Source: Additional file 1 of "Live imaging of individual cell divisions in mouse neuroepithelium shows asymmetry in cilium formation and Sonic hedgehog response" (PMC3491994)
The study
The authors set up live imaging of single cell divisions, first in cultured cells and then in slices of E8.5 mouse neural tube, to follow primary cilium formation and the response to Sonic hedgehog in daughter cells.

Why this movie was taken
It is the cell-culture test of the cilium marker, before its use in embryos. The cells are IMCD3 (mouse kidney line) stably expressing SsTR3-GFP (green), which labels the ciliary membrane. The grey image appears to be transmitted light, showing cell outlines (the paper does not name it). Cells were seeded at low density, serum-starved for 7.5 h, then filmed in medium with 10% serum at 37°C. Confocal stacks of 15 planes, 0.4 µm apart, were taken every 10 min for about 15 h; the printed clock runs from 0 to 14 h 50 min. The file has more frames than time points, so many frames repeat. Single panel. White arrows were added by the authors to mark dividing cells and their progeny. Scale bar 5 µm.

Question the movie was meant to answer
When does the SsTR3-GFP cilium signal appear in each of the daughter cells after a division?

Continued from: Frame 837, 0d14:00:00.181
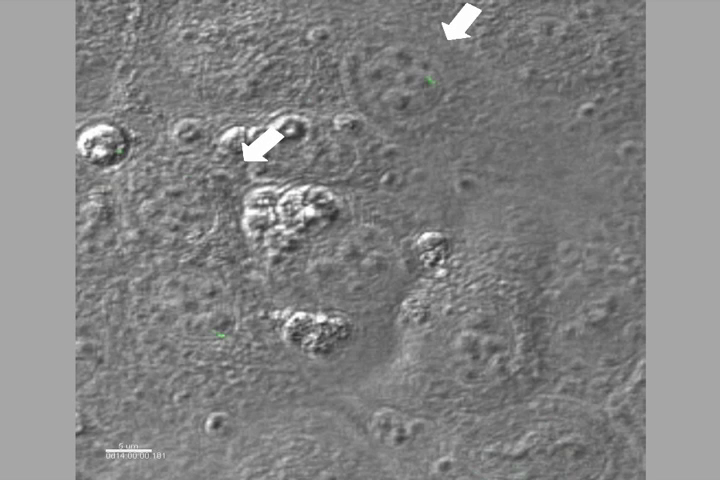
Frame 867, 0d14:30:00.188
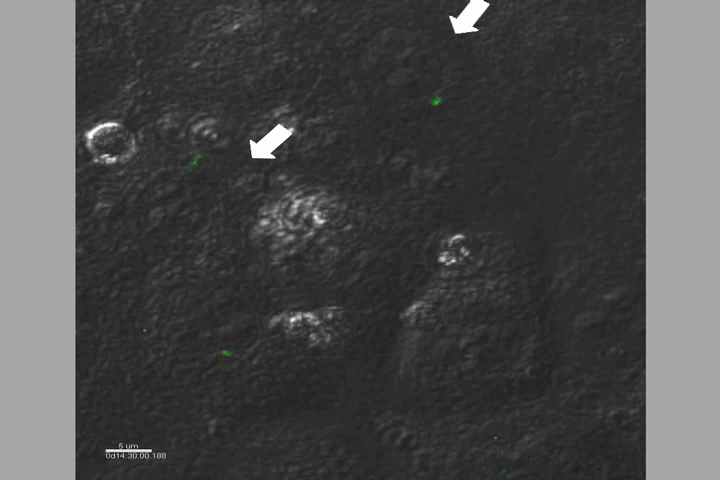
Both daughters of the second pair now probably carry SsTR3-positive cilia, about twelve hours after division. The upper daughter's signal returned as a speck at its nuclear margin at 14 h 10 min, became a short streak at 14 h 20 min and is now an oblique signal 1.5 to 2 µm long. Its recurrence at nearly one site favours a cilium gaining receptor or tilting into view, although the much darker transmitted image exaggerates the latest gain. The lower daughter's cilium was continuously detectable, turning from nearly upright in the image plane to level; at 14 h 10 min it lay against that daughter's nucleus, which strengthens its assignment. The lower daughter was thus the first to hold an unbroken signal, although the upper one had shown intermittent signal earlier, so the true order of ciliation is uncertain.

The first pair's ciliated daughter keeps its signal, now a compact spot, perhaps seen end-on. Having already crossed the nucleus, the cilium moved roughly 4 µm farther relative to it by 14 h 20 min and now lies just outside the nuclear margin, probably through nuclear movement or centrosome migration. Its sister still shows no match.

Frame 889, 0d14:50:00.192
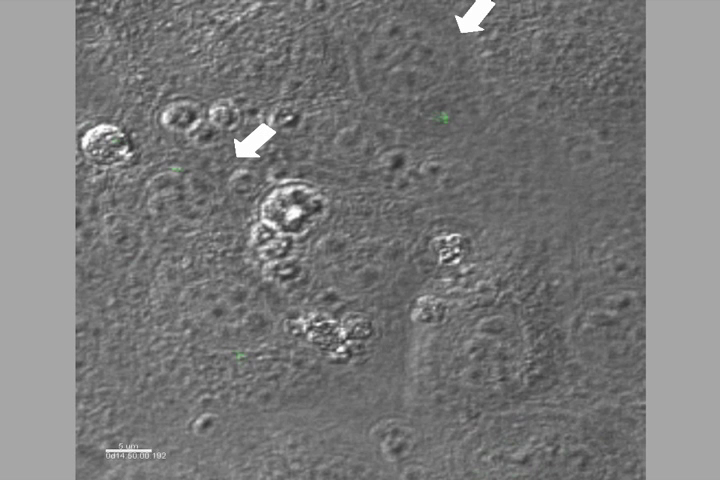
By the end of the movie, three of the four daughters probably carry SsTR3-positive cilia, and ciliation looks asynchronous in the first pair, less clearly so in the second. The second pair's upper daughter was reduced to a faint speck at 14 h 40 min, then regained a level streak about 1 µm long on the margin of a sharply resolved oval nucleus. Its visibility against a bright transmitted image strengthens the cilium reading, and the shorter projection than at 14 h 30 min suggests tilting or focus rather than growth. The lower daughter's cilium stayed detectable, shifting 2 to 3 µm between time points, probably with cell or centrosome movement.

The first pair's ciliated daughter keeps its spot, now several micrometres outside the nucleus, while its sister still shows none, nearly five hours after unbroken signal began. In the second pair, the upper daughter was the first to show a spot, at about 11 h, but the lower was the first to keep one, from 13 h 20 min against 14 h 10 min, so the order depends on the criterion. Unequal mother-centriole age could explain the first pair's lag, but centrioles are unlabelled here, and slower receptor loading fits too. The blebbing cells' diffuse GFP remains non-ciliary.

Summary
A primary cilium grows from the mother centriole, which also serves a spindle pole, so each daughter must rebuild or reload its cilium after division. SsTR3-GFP reports this only once enough receptor occupies the ciliary membrane. Two marked cells without a detectable cilium rounded up soon after filming began. They divided by about 2 h and 2 h 10 min, then flattened by 3 h 50 min with interphase nuclei later evident. The daughters then went many hours without a stable cilium; spots at 5 h 40 min and 7 h 50 min lay some 9 µm outside the first pair and probably belong to an adjoining cell. One first-pair daughter showed a flickering speck at 8 h 30 min and unbroken signal from 10 h, clear by 10 h 30 min. The second pair's upper daughter showed a spot from 11 h to 11 h 30 min, intermittent signal from 12 h 10 min and unbroken signal from 14 h 10 min; the lower showed intermittent signal from 11 h 50 min and unbroken signal from 13 h 20 min. Changing streaks near the nuclei suggest anchored cilia tilting. An undivided neighbour's cilium faded gradually over hours and was last detected at 10 h 40 min.

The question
The movie answers it partly. In the first pair, one daughter became positive about 8 h after division, with hints from 6.5 h, while its sister remained negative at 14 h 50 min, nearly five hours after unbroken signal began; refractile bodies partly over the sister weaken that absence after 12 h 30 min. In the second pair, first signals came about 9 h (upper) and 9.5 h (lower) after division, and unbroken signals at about 12 h (upper) and 11 h (lower), so both became positive within an hour or so of each other and the order depends on the criterion. Intermittent signal, faint borders and focus changes make these times and owners provisional. Signal onset dates receptor detection, not axoneme assembly, and two pairs cannot establish a rule.

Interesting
1. The undivided neighbour's cilium lost about half its signal between 3 h 50 min and 5 h 30 min and was last seen at 10 h 40 min, without visible division. Returned serum may have triggered resorption or receptor loss, and bleaching by repeated imaging is possible. In other work on this line, rapid shedding was the commonest route of cilium loss, with slower loss also seen [PMC6699714]; the gradual fading here does not look like a single shedding event. Confidence is high for the loss, low for the cause. An ARL13B co-label, a cell-cycle reporter, serum-free controls and a lower imaging dose would test this.

2. Daughter signals flickered for an hour or more before lasting: from 8 h 30 min in the first pair, and from about 11 h in the second. They could be short cilia near the detection limit, failed ciliation or receptor-bearing vesicles. Confidence is moderate that they precede the lasting cilia, because they recur beside the same nuclei. Faster imaging with a centriole marker would show whether the spots sit on a daughter's centriole.

3. The first pair's lasting cilium passed from one edge of its nucleus across to the other between 12 h and 14 h and then beyond it, over 10 µm relative to the nucleus by the end. The nucleus slid while the cilium also moved the opposite way, so the two may be repositioned after ciliation. Confidence is high for the relative shift, low for the mechanism. Centrin and nuclear labels, with microtubule or dynein inhibition, would test this.

